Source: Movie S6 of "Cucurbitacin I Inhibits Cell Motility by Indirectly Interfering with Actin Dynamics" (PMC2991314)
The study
The authors test how cucurbitacin I, a plant triterpenoid, affects cell movement and the actin cytoskeleton in cultured mammalian cells and Dictyostelium amoebae. They compare it with jasplakinolide, a drug already known to bind actin filaments directly and stabilise them.

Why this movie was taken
It is the jasplakinolide comparison in B16-F1 mouse melanoma cells. The cells were grown overnight at low density on a laminin-coated dish and imaged at 37°C, one frame every 5 min, before and after adding 200 nM jasplakinolide. The drug was washed out after 100 min and imaging continued. There is a single greyscale panel; it looks like phase contrast, although the caption does not name the method, and no fluorescent marker is shown. The printed clock runs from 00:00 to 17:40 (hours:minutes), and a label at the bottom gives the treatment stage, from "No compound" to "Compound removed". No scale bar is visible in the first or last frame.

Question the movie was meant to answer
Do the movement and shape of the cells differ before, during and after jasplakinolide, and if so, how and when?

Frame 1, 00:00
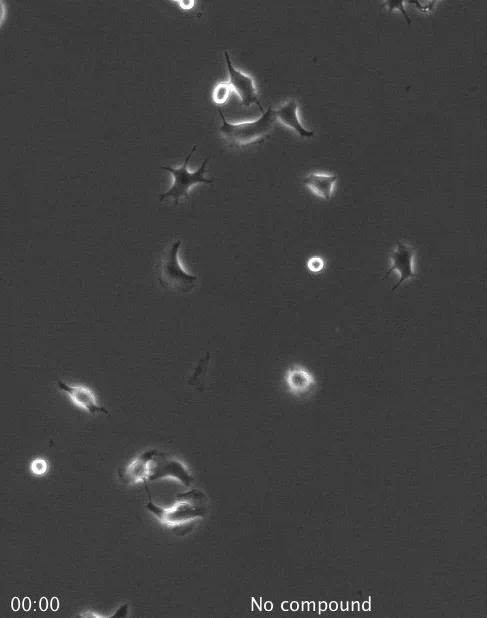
B16-F1 melanoma cells crawl by turning over actin. Known work on these cells shows filaments polymerising against the membrane of a thin lamellipodium, largely through Arp2/3 branching, while cofilin-driven disassembly returns monomers for reuse. Integrins grip the laminin, and myosin II pulls the body and tail forward. Jasplakinolide should test the recycling step: it stabilises filaments and promotes their nucleation, so it can drain the monomer pool and leave actin locked in the wrong places. Washout will then ask whether the cells can rebuild a working cycle.

Before the drug, the sparse cells are mostly attached but differ in shape. Several look polarised: the crescent-shaped cell near the middle left and the broad cell in the upper cluster each have a faint, thin, convex margin, probably a lamellipodium, opposite a concave edge stretched between two pointed ends, probably the contractile rear. Others are spindle-shaped, triangular or star-shaped, with tapered processes that could be protrusions or retraction fibres still holding the laminin. A few compact, strongly refractile cells are thick and rounded, which could mean mitosis, weak attachment or death. One frame gives shape but not movement, so the untreated period must show which of these cells migrate.

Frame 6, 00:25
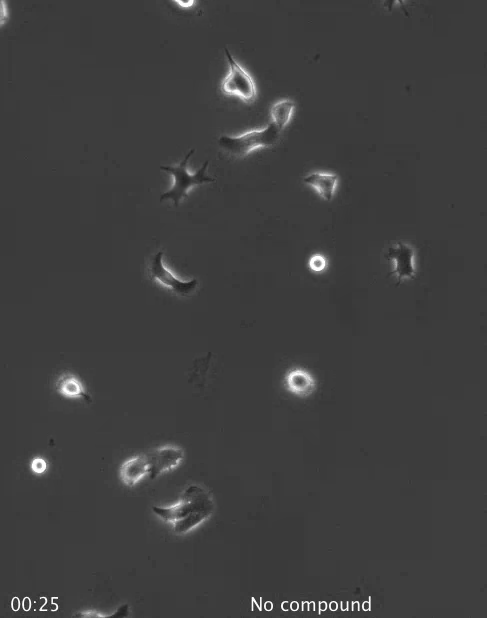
Untreated cells are cycling adhesion, protrusion and retraction, giving the baseline for the drug. The crescent cell confirms its predicted polarity: its convex margin advances while its upper tip swings around and its lower tip stays nearly anchored, so it turns as it crawls. Actin assembly at the front and myosin-driven pulling behind would explain this.

Retraction is more abrupt. The triangular cell touching the broad upper cell pulls in its long tail between 00:10 and 00:15, and the arched cell in the lower cluster loses its pointed end between 00:20 and 00:25, probably as adhesions give way under tension. The spindle cell also shortens and shifts, trailing a small tail. These processes therefore behaved as trailing attachments. The refractile lobe on the uppermost cell is drawn into one teardrop outline, so it may have been part of that cell.

The star-shaped, isolated triangular and small round cells barely move, so motility already varies without drug.

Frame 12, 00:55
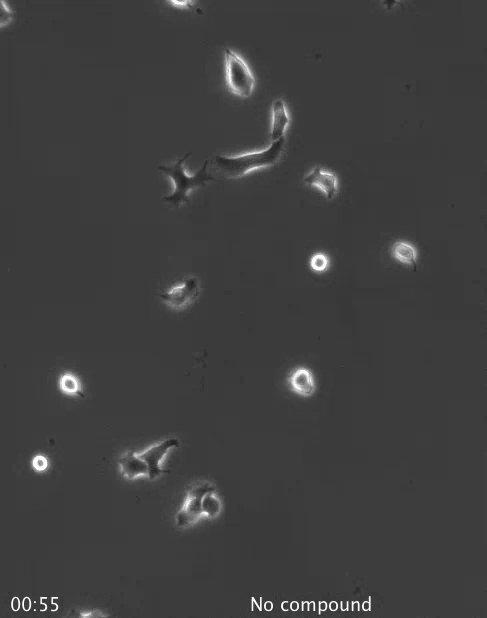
Without drug, the cells keep coupling slow protrusion to sudden tail release, now through a complete cycle. In the crescent cell, a broad convex margin spreads on the lower side while the upper arm thins into a long tail by 00:45. That tail is gone at 00:50, leaving a compact, fan-like cell. Continued actin assembly at the front probably stretched the rear against its laminin attachments until myosin-driven tension freed it. The lower pair does something similar, losing its pointed end between 00:40 and 00:45 before a rounded lobe becomes distinct.

The flat, spiky cell on the right contracts between 00:30 and 00:35, leaving thin retraction fibres, then one tail, so low movement earlier did not mean a permanently static cell. The broad upper cell advances more smoothly on its lower side and lengthens toward the star-shaped cell, which stays largely fixed along with the small round cells. Shape change and retraction alone therefore cannot be taken as drug effects later.

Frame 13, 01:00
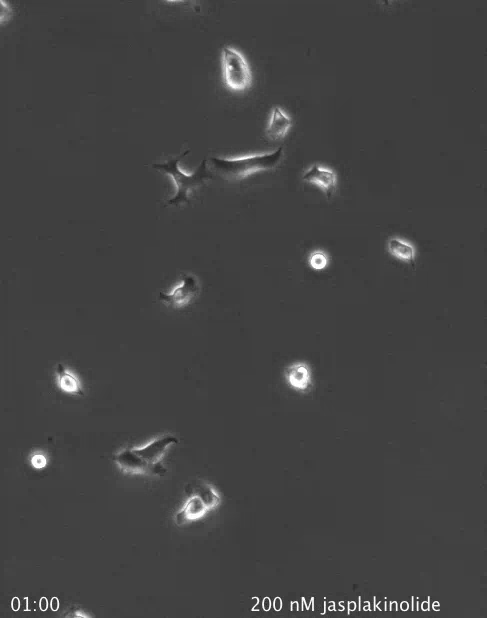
Jasplakinolide is now labelled as present, but the cells still show the mixture of spreading and retraction seen without it. At most one frame interval has passed, so the drug may only just be entering them and binding filaments.

The small cell above the broad cell breaks contact and shortens from an elongated shape to a compact diamond, while the broad cell's adjoining tip pulls back. Tension probably overcame a weak contact, as in earlier tail releases. In the lowest pair, one cell becomes thicker and more refractile as its partner flattens, so contraction and spreading occur side by side. The neighbouring pair broadens along its lower margin, and the refractile cell at the left extends a short upper process, suggesting that protrusion still works.

The star-shaped cell keeps its arms. The slight shift shared by all cells, including the round ones, is stage displacement, not migration. No response can yet be attributed to filament stabilisation; a sustained loss of protrusion or tail release would be more telling.

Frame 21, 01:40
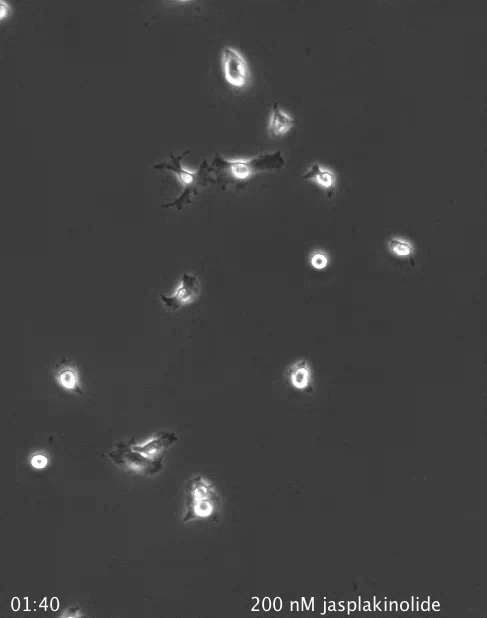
Jasplakinolide now appears to be uncoupling the cell body from its margin: the bodies draw together while the edges stay attached, and travel stops. Travel fails before shape does. The crescent cell, which kept shifting before drug, holds its position from about 01:05, and the broad cell's edges slow sharply by about 01:10, although either alone could be a chance pause. The lowest pair keeps rearranging until about 01:25, and the left refractile cell's upper process spreads, then withdraws.

By 01:35 the broad cell has lost its smooth convex front, and its body has gathered into a thick, refractile centre between thin, ragged ends. The star-shaped cell does the same while keeping its arms, and the lower-left pair's margins also turn jagged. This similar change in neighbouring cells, without abrupt tail release, departs from the baseline.

Probably, stabilised filaments and scarce monomers prevent an organised lamellipodium from being renewed, while myosin pulls lasting actin inward against persistent adhesions. In Aplysia growth cones, jasplakinolide likewise stops leading-edge assembly while myosin II keeps retracting the network [PMC3281045]. Phase contrast cannot show that actin rearrangement here. Refocusing is unlikely to explain it, because outlines changed while the small round cells scarcely did.

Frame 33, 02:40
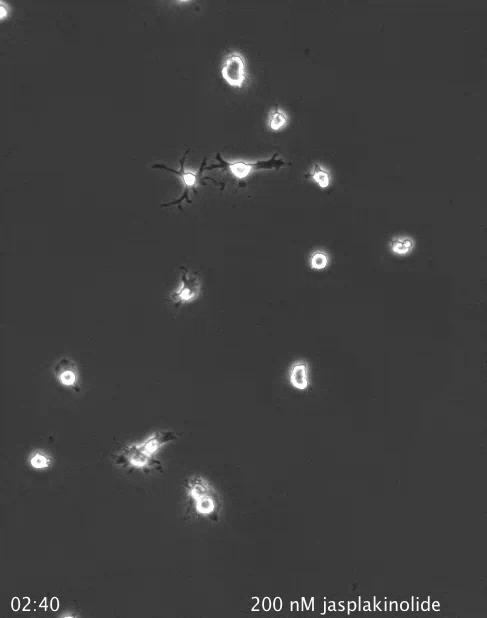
Jasplakinolide-treated cells have now lost most of their spread margins without gaining new ones, so retraction continues while protrusion and travel have stalled. The collapse is gradual. The webs of the star-shaped and broad cells thin into branched strands whose tips mostly hold their places, while their bodies become compact and refractile. In the lower-left pair, the ragged sheet breaks into fingers as both bodies thicken steadily, mostly between 01:40 and 02:20. The crescent cell's lobes shrink to short spikes, and the small cell above the broad one rounds up.

Adhesions probably pin the strands while contraction draws cytoplasm out between them; microtubules may help support the longer arms. Such arborised shapes also follow actin-depolymerising drugs, so they fit loss of usable peripheral actin, but do not show that filaments are stabilised. In other cells, jasplakinolide gathers actin into disordered aggregates.

The knobbly outlines on some rounded cells may be blebs. Toxicity remains possible, but most cells stay attached; recovery after washout would argue against it.

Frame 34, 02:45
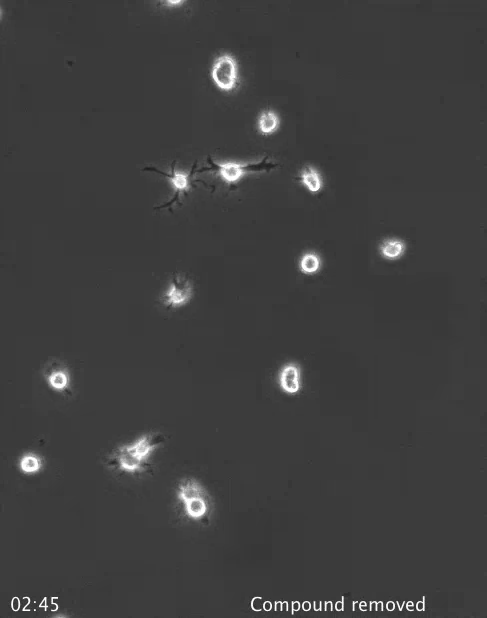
The cells remain in the jasplakinolide-arrested state at the first frame after washout, with no recovery of protrusion yet. The star-shaped and broad cells keep essentially the same branched arms around compact bodies, and the lower-left pair is still ragged. No cell has rebuilt a smooth, thin front. All the cells that stay within the field also kept their places relative to one another through the medium change, so even the rounded ones probably still hold the laminin.

A lag is expected: at most one frame interval has passed, jasplakinolide binds filaments tightly and leaves cells slowly, and the stabilised actin must then be dismantled to replenish monomers. The lobes on the rounded cell at the far right look less distinct, which could be bleb retraction, but focus changed across the field, so neither this nor the softer, rounder bodies can be read as early recovery. Renewed thin margins would be better evidence.

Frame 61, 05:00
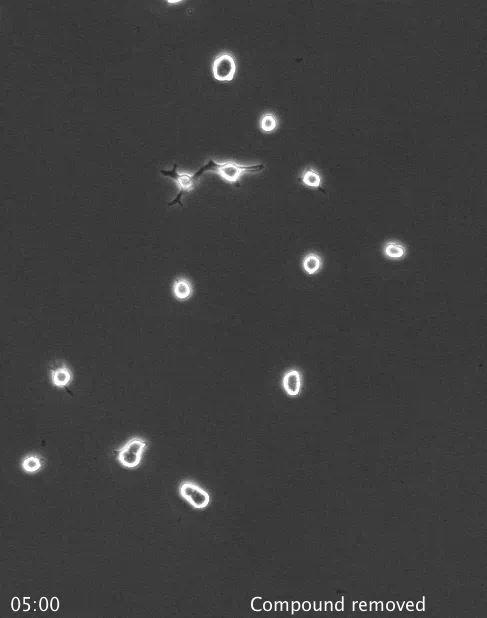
More than two hours after washout, the cells are still mainly withdrawing their edges rather than rebuilding them: no broad lamellipodium forms and none of them travels. The formerly crescent-shaped cell gradually loses its spikes and is round by 04:40. The lower-left pair draws in its ragged fingers, and the lowest pair compacts until the notch between its lobes nearly disappears, which need not mean fusion. The star-shaped cell keeps fewer, shorter arms, while the broad cell's right arm shortens into a smoother process and the strands between these two gather into one smooth arm.

Cortical tension is probably rounding the cells as their last peripheral adhesions release. Retained jasplakinolide could still be blocking protrusion; alternatively, returning filament turnover could be letting pinned strands retract before fronts can form.

By 05:00 the star-shaped cell's body looks less refractile, perhaps flattening slightly. A small cell to the right keeps a spike at a site that was already attached under drug; this lengthens a little, without a front. Neither establishes recovery. Continued attachment and intact outlines argue against widespread death so far.

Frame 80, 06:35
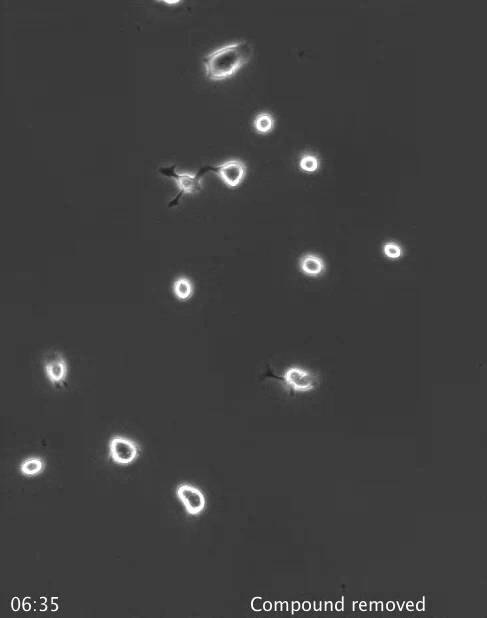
Nearly four hours after washout, some cells are making new protrusions, so they are beginning to rebuild a usable actin cycle. The small cell on the right leads: its outline enlarges steadily from 05:00, to roughly one and a half times the area by 06:20, as it spreads into a wedge. The oval cell at the lower right sends out a process from about 05:30, forked by 06:00, and then spreads on the opposite side. The uppermost round cell loosens at about 05:50 and flattens and elongates with thin margins by 06:35, while the cell at the left edge enlarges a faint margin on its upper side. The star-shaped cell's body keeps flattening, which supports the tentative recovery at 05:00.

The small cell on the right then abruptly rounds up between 06:20 and 06:35, nearer its former broad end. Contraction has probably freed its tail before the new front adhered firmly. The broad cell's right arm withdraws more gradually.

Other cells stay round, perhaps because drug loss and filament dismantling vary between cells. Recovery weakens the case for general lethal toxicity, but sustained crawling has not returned.

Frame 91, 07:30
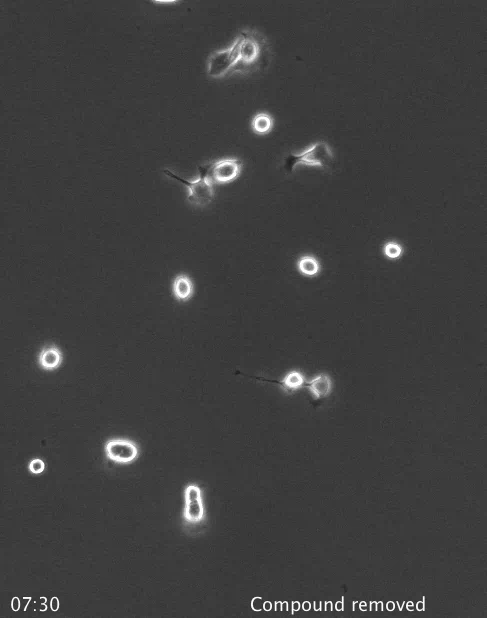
Four to five hours after washout, recovery has reached body displacement in some cells, although protrusion is not yet stable. The small cell on the right that rounded up re-spreads from about 06:45 and is a wedge with a thin, broad margin by 07:10, so its collapse was reversible. The star-shaped cell spreads a margin on its lower side, shifts that way and absorbs its lower arm while its left arm thins behind it. Renewed actin assembly at one side, coupled to contraction elsewhere, would explain this.

The left-edge cell moves a short way toward its new margin, trailing a small tail, then loses both and rounds up. The lower-right cell extends its thin process while spreading a fan opposite, leaving two bodies joined by a narrow bridge. The uppermost cell also becomes two-lobed, and the lowest pair's notch returns, arguing against complete merging there. Either cells pressed together are separating, or single cells are being stretched by competing fronts; outlines alone cannot tell.

Not every cell improves. The small round cell at the lower left shrinks to about half its projected area, mostly between 06:35 and 06:55, while keeping a sharp, intact outline; it may have lost contact area or volume. Several others remain round.

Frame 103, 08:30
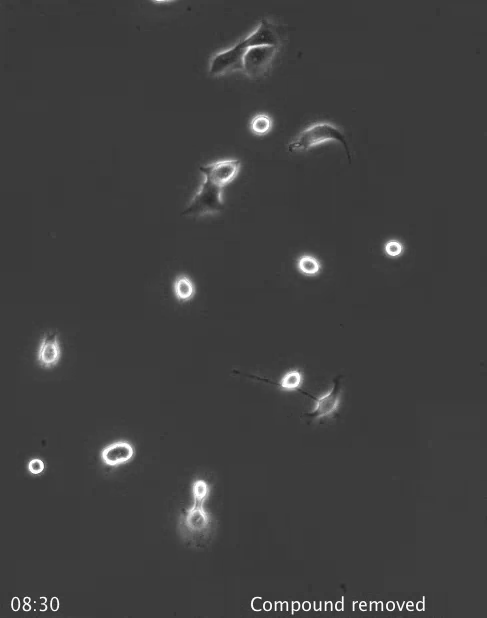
Nearly six hours after washout, the small cell on the right has recovered a whole crawling cycle. It builds a convex margin, its body advances behind this, and both ends stretch into tails by 08:20. The left tail is then drawn in by 08:30, leaving a crescent like the untreated one. Actin assembly at the front, rear adhesion and contraction therefore seem coupled again.

The star-shaped cell loses its left arm by 07:40 and flattens steadily, while the uppermost bodies spread with a sharp border between them, favouring two adjoining cells there. At the lower right, one body forms a concave rear and pulls away, drawing the bridge into a thread; in the lowest pair, the lower lobe spreads and narrows the neck. In each pair, the partner stays rounded, so one active front probably does most of the pulling, though this does not prove separate cells.

The left-edge cell sends out short processes again. Several others remain round, so recovery is still uneven.

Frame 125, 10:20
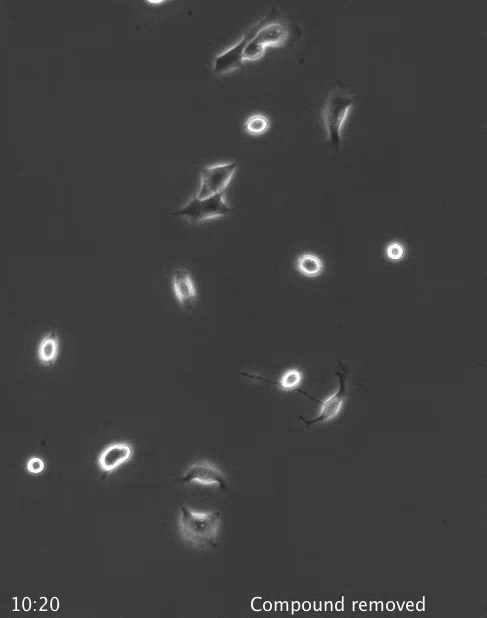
About seven and a half hours after washout, renewed fronts now pull joined bodies apart. In the lowest pair, the neck thins to a thread by 08:50 while the upper body is still rounded; that body spreads its own convex margin by about 09:25, and the thread is gone by 09:45. Two fan-like cells with concave rears facing each other then remain, so traction in opposite directions probably severed a tether. Two bodies with a border between them were already visible here around 00:50–01:10, so adhering cells coming apart is likelier than a delayed division.

The small cell on the right draws in both tails by 08:50, then rebuilds a front and a single tail while turning, so it repeats and redirects its crawling cycle. In the pair below it, the refractile upper body flattens, but neither cell travels far.

The former crescent cell at the middle left, round since 04:40, makes a first small process at about 09:50 and loosens and elongates from 10:00. The same cell crawled before drug, so its rounding was reversible, if late. Recovery remains uneven: the lower-right thread holds, the left-edge cell withdraws its processes, and others stay round.

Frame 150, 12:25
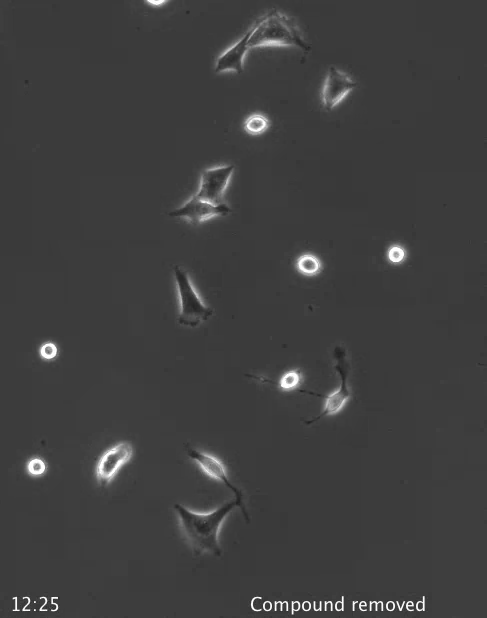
Nearly ten hours after washout, more cells have rebuilt polarised shapes, so recovery is spreading cell by cell. The late-starting cell at the middle left narrows at its upper end by 11:00, then flattens into a wedge with a broad, irregular lower margin. The rounded member of the uppermost pair spreads into a fan with a concave rear, mainly after 11:20. Renewed actin assembly at one side, with contraction opposite, would explain both. The lower-left pair, which has shared one smooth refractile outline since the rounding, lengthens slowly along one axis but stays thick.

The small cell on the right releases its lower tail between 10:40 and 11:00 as its body moves up, then extends a side arm and re-spreads, repeating its cycle.

The separated lowest cells touch again by about 11:55: the upper one becomes a spindle with a lengthening process, and the lower one's drawn-out corner meets it. This probably reflects chance contact, so severing the tether did not send them steadily apart.

The left-edge cell rounds fully, the lower-right thread still holds, and several cells remain round.

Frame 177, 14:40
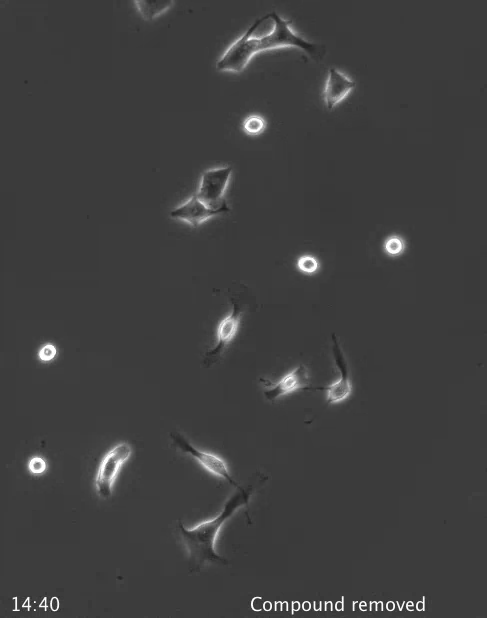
About twelve hours after washout, the late-starting cell at the middle left completes a crawling cycle, with rapid rear release. Its lower margin fans out to the right by 13:10 and the upper tail thins. Between 13:25 and 13:40 the tail shortens and is gone as the body draws into a compact, refractile mass behind a broad, thin front. Contraction probably outpulled the rear adhesion, so protrusion and tail release both work here. From about 13:55 the front splits into two opposing lobes around the thick body, probably because competing protrusions pull against contraction, so polarity is not stably held.

The rounded body on the lower-right thread puts out short processes, then flattens mainly after 13:55; the thread still holds. Its partner's lower process thins to a very faint fibre ending in a small foot on the laminin, so that adhesion outlasts the retraction.

A small gap, present at the top of the uppermost pair by about 12:55, widens mainly after 13:45 and is bounded by a thin strand, probably as a sheet retracts between anchored points. The lowest pair stays in contact as the lower cell protrudes past it.

The small cell on the right pauses, and five cells remain round.

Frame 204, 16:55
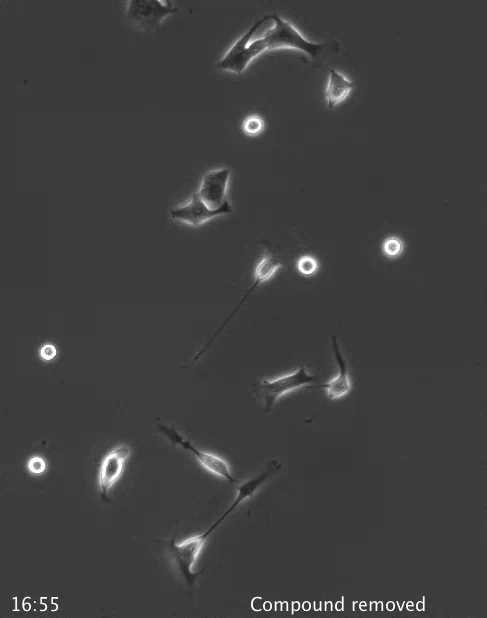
About fourteen hours after washout, the late-starting cell resolves its competing fronts into one direction of travel. Its lower lobe narrows into a tail by 15:25, while its upper lobe repeatedly reshapes its thin margin. The body then moves toward that margin, mainly after 15:25 and fastest after 16:30, drawing out a very long tail whose tip barely shifts until about 16:50. Actin-based traction at the front and myosin-driven pulling probably haul the body forward. Travel has therefore returned here, but this tail does not let go as the same cell's did at 13:40.

The lowest cell's cytoplasm separates into two swellings as the bridge between them thins, the far one extending further, so opposing traction probably persists. The formerly rounded cell on the lower-right thread finishes flattening, yet the thread holds, and its partner keeps its faint fibre to the laminin.

The lower-left pair still shares one outline; after lengthening by about two-fifths since 09:00 it stops and begins to shorten, leaving a small tail. The other flattened cells change little, and the five round cells remain arrested, whether from lasting drug effects or unrelated damage.

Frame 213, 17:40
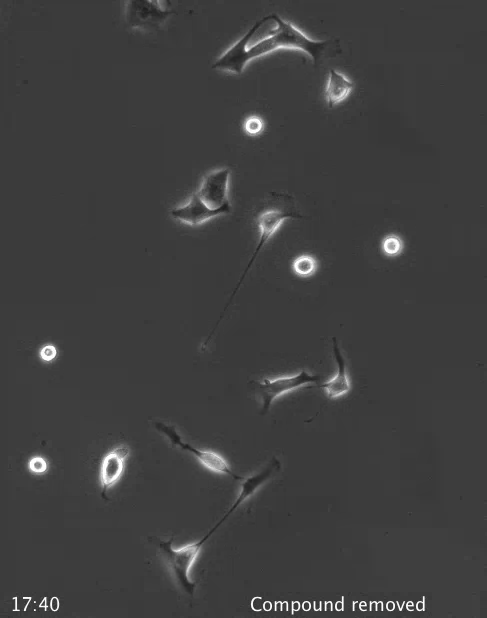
About fifteen hours after washout, the late-starting cell sustains directed crawling. A broad, thin front keeps reforming ahead of it as the body travels past the neighbouring round cell, turns, and slows after about 17:25. The tail tip draws in slightly by 17:00, then scarcely moves, leaving a small bulb. Actin assembly and traction probably drive this advance, while residual rear adhesion outlasts contraction.

Elsewhere, protrusion is slower. The lowest cell spreads a lobe away from its bridge, the spindle cell's process still ends at or close to the swelling at the bridge's far end, and the uppermost pair's gap widens a little as its outer ends extend. The lower-right thread still holds.

Across the movie, jasplakinolide stopped travel and gradually collapsed margins; retraction continued after washout, and protrusion returned only hours later. This fits slow restoration of actin turnover, which phase contrast cannot show directly. Five cells stay round, so recovery is incomplete; the one beside the crawling cell enlarges slightly, perhaps swelling or lifting.

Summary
B16-F1 cells crawl by assembling actin at a thin front, gripping laminin, pulling the body forward and releasing the rear, with filament disassembly supplying monomers for the next front. Before drug (00:00–00:55), several cells ran this cycle, with smooth convex fronts and abrupt tail release, while others barely moved.

Jasplakinolide, labelled from 01:00, slowed travel before it changed shape. The crescent and broad cells slowed sharply or stalled by about 01:05–01:10, while the lowest pair kept rearranging to about 01:25. From about 01:20–01:40 margins became ragged and bodies gathered into refractile centres; by 02:40 branched, pinned arms remained. Probably, locked filaments and scarce monomers halted front renewal while contraction continued, as shown in Aplysia growth cones [PMC3281045].

After washout (label from 02:45), most cells kept withdrawing and rounding until about 05:00. The small cell on the right then began to spread, new processes followed from about 05:30, limited body displacement by 07:30 and a full crawling cycle in one cell by 08:30. The former crescent cell, round since 04:40, loosened only at about 09:50, released a tail by 13:40, then crawled with a long tail from about 15:25. Five cells were still round at 17:40, two of which had been small and round before drug.

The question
Yes, shape and movement differ between the stages. Cells are polarised and variably motile before drug (00:00–00:55). Motile cells slow or stall within about 10 min of the drug label; smooth fronts are largely lost by 01:40 and cells are arborised by 02:40. Washout does not restore them promptly: rounding continues to about 05:00, and protrusion, then crawling, returns unevenly (06:35, 08:30, 10:20, 17:40).

The movie answers clearly for the sequence and substantial reversibility, including in the same crescent cell, but only partly for cause. The untreated period is short, cells are few, some untreated cells also pause, and no vehicle-and-washout control is shown. Phase contrast also cannot show filament stabilisation, so the actin mechanism is inferred.

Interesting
1. Recovery is staggered by hours between neighbours and does not follow earlier motility: the small cell on the right barely moved before drug yet crawled first, and the crescent cell moved early yet recovered late. One small round cell instead shrank to about half its projected area (06:35–07:30). Drug retention, filament dismantling or cell-cycle state might differ, or some round cells may be damaged. The variation is clear; its cause is not. Imaging a live F-actin probe with a viability dye, alongside vehicle-treated cells, would help separate these.

2. Recovering bodies were joined by narrow bridges: the lowest pair's was severed by 09:45, while the lower-right thread lasted to the end. The lowest pair already looked like two bodies around 00:50, so cells pressed together by rounding probably separated again. The lower-left pair also looked double before drug but kept one shared outline from about 05:00 to the end, which could be tight adhesion or fusion. Only the lower-right cell looked single and round throughout the untreated period, so delayed division is possible there, at low confidence. Nuclear, membrane and midbody markers, with lineage tracking from before drug, would test it.

3. The former crescent cell released its tail abruptly before drug (00:45–00:50) and again after washout (13:25–13:40), yet on its last run (15:25–17:40) the tail tip moved only about a fifth as far as the body. Rear release had therefore returned, and the later hold may be chance adhesion, the path taken or incomplete recovery. I am sure of the contrast, but it is one cell. Paxillin and myosin II imaging, plus tail lifetimes in controls, would test it.

